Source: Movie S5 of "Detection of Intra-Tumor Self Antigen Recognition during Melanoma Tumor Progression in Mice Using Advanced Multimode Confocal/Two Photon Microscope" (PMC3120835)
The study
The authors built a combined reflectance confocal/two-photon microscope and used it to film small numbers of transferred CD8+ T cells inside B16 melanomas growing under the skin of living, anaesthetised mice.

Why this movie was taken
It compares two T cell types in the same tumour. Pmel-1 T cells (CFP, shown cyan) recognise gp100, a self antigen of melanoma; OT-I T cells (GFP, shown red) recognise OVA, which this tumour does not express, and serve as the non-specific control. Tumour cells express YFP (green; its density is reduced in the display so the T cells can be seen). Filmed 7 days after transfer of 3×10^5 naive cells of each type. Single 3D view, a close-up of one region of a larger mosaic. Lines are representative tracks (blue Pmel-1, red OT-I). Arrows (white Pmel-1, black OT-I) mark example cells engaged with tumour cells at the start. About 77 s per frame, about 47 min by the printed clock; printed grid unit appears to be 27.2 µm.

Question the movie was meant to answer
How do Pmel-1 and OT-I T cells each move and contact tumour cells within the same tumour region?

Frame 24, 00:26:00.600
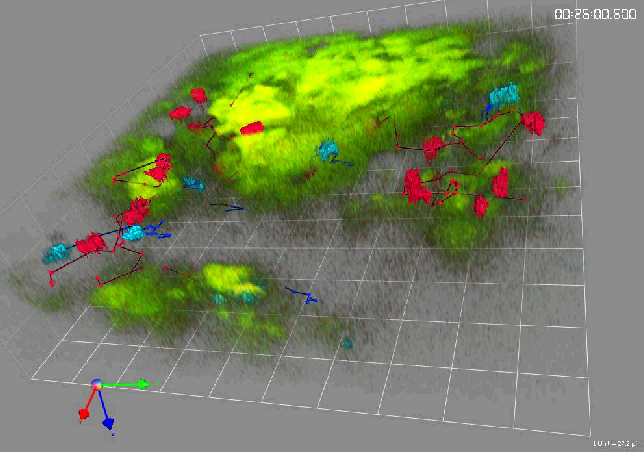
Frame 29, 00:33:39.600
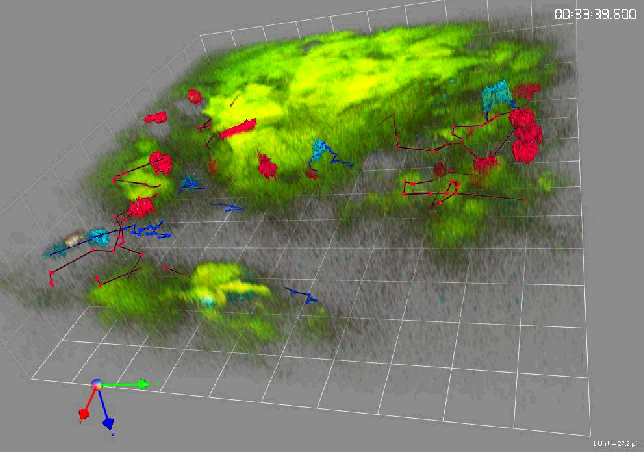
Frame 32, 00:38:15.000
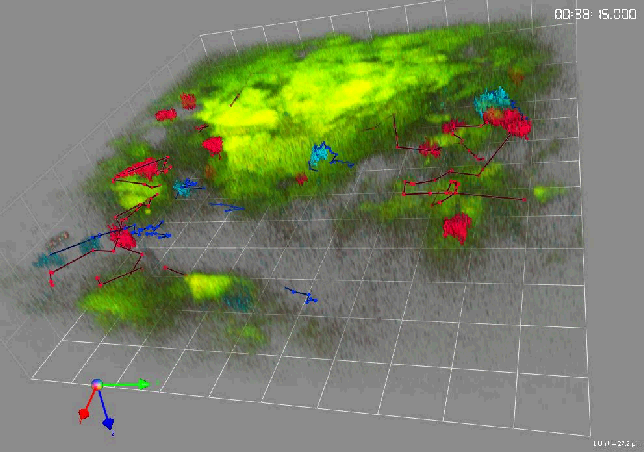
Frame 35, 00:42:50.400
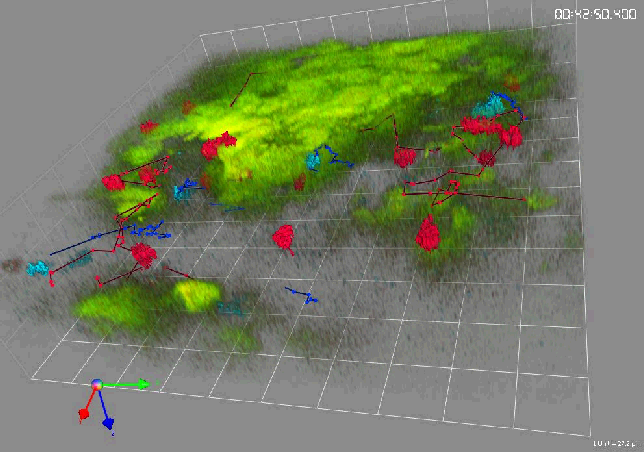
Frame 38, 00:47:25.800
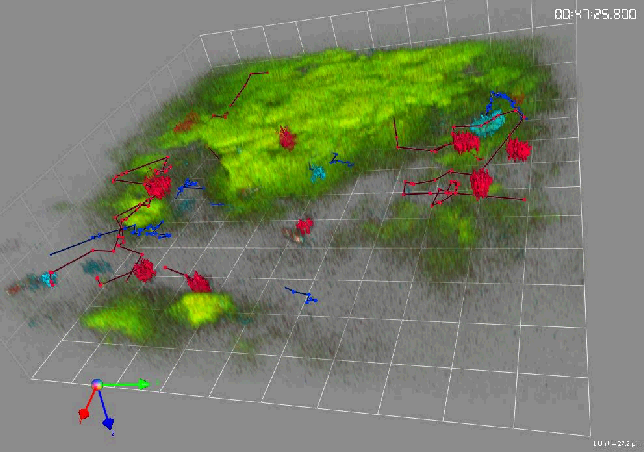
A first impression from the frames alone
OT-I cells gather beside an arrested Pmel-1 cell and stay near it for about 20 minutes. Frames: OT-I signals merge over the island (24-26), move together to the upper mass's far end (27-29), stack into a column, then partly disperse. Two or more press against the Pmel-1 cell (31-35), and OT-I cells are still nearby at the end. The Pmel-1 cell moves little beyond the shared drift. Established: in other systems, T cells engaging cognate target can recruit other T cells through chemokines regardless of receptor specificity. Inference: gp100-engaged Pmel-1 may attract bystanders that lack their antigen. A vessel, a collagen path or crowding could also produce the cluster. This is one site, and individual cells cannot be followed through the merges.

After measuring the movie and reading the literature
Control T cells drift near a parked cell
In one tumour movie a few T cells that cannot recognise the tumour moved together toward one slow tumour-specific T cell, but a top view of the same tissue shows a gap where the angled view shows them pressed together, and no clear attraction was detected around other such cells.

The question is whether T cells that cannot see this tumour (OT-I) gathered around one tumour-specific Pmel-1 cell that had stopped moving, as if called by it. The evidence is one event beside one cell in one recording. The decisive tests could not be run: 3D distance, vessel position during the event, matched tumour edges without Pmel-1 cells, and chemokine block.

The movement is real. In Movie S5, OT-I cells meet over the small island, travel to the far end of the upper mass, line up and partly separate. Movie S4 shows the same recording from above, with the same journey; the mean count within 40 pixels rises from 1.6 to 2.9.

The contact is not shown. In five of five frames when S5 shows red pressed on cyan, the top view leaves 12-13 pixels between the edges, about one T-cell width. The scale is approximate, and thresholding or perspective could alter the gap a little. An OT-I neighbour was already beside the site in 30 of 30 frames listed, so the gain is one or two cells.

Recruitment predicts OT-I enrichment around, or turning toward, other Pmel-1 cells. Shuffling T-cell labels showed no excess at three distances, in a test that detected one planted OT-I per Pmel-1 cell. Headings showed no bias in four of four settings once this event was removed.

Some measurements go the other way. With the event kept, headings lean weakly toward Pmel-1 cells against shifted positions (p 0.00-0.10), though not against places OT-I cells use (p 0.09-0.35). Late steps point at this cell, yet 8% of random nearby points score as well and the OT-I neighbour's position nearly so. OT-I counts within 20 pixels of other Pmel-1 cells are twice those around OT-I cells. And four OT-I objects were already within 40 pixels early on, so crowding here is not peculiar to the late event.

The likelier cause is shared ground. The paper's reflectance panel shows vessel-like bands in this region, and the authors report T cells near tumour vessels. That a vessel guided these cells is inference.

Fig. 5, Fig. S4 and the passages read report speed, confinement and edge position, not distances between the two T cell types. Recruitment of CTLs of another specificity is known from tumouroids (PMC7669268). A weak local attraction is not excluded, but nothing here requires it.

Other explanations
1. Attraction to an unlabelled source (antigen-presenting or stromal cell) or to the OT-I neighbour, about 15%. For: bias toward the neighbour's position 0.30, close to 0.36 for the Pmel-1; two OT-I objects stay side by side there. Against: nothing specific; no such cells are labelled, so not testable.

2. Chemokine recruitment by a gp100-engaged Pmel-1 cell, about 7%. For: late heading (0.36), raised counts within 40 px, known cross-specific CTL recruitment. Against: no OT-I excess around Pmel-1 cells by random labelling, no heading bias without this event, no heading bias toward this cell in S4 f1-17 (-0.05, n=43) although it was present. Weak or local attraction is not excluded.

3. Pure display artefact with no real movement, about 5%. For: blobs merge by thresholding. Against: movement is seen in 2 of 2 renderings.

4. Tissue drift, about 3%. Against: Pmel-1 and neighbour shift little while the group moves tens of pixels.

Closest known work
Nearest opened: PMC7669268 (eLife 2020, passages). CTLs engaging cognate tumour recruit distant CTLs, partly by CCL3/CCL4, including CTLs of another specificity (OT1 and gBT1). Same: the proposed mechanism. Different: tumouroids in 3D collagen, population measurements over hours, against 1 event beside 1 cell in vivo. What would be left as new is only a single-cell in vivo instance, which this movie does not establish.

PMC2118741 (Boissonnas 2007; not available). PMC7669268 cites it for non-specific T cells infiltrating deeply only with tumour-reactive CTLs present.

PMC6825240 (not opened, abstract opening only). Memory CD8 T cells recruited to and clustered around activated APCs through CXCR3. Different: APC-centred.

PMC3120835 (source, opened): same cells; no pairwise analysis seen.

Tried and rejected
- Counting contacts in the oblique S5 view: merged blobs and projection made it unreliable, so I used S4.
- Local density at 40 px (2.19 vs 0.74 random) as proof of enrichment: rejected because one early neighbour fills much of it, a random field ignores shared habitat, and at 20 px it is 0.31, below that around OT-I (0.37).
- Count around other Pmel-1 cells at 20 px (0.75 vs 0.37 around OT-I, 0.18 random): this runs against my reading; random labelling gave no excess (15 vs 13.8), but it used only 4 time points.
- Mosaic-wide heading bias, p=0.02: in 9 settings it depended on this event and on the null. Removing the event also cuts the sample, so a weak bias could be missed; the planted-bias control raised the statistic (0.124 to 0.337 with 20% of steps redirected) but was not run on the reduced sample.
- Steps came from nearest-neighbour linking, not verified tracks.
- Depth triangulation from S4 plus S5: not attempted.
- The 'artefact' label refers to the apparent contact; the movement itself is real.

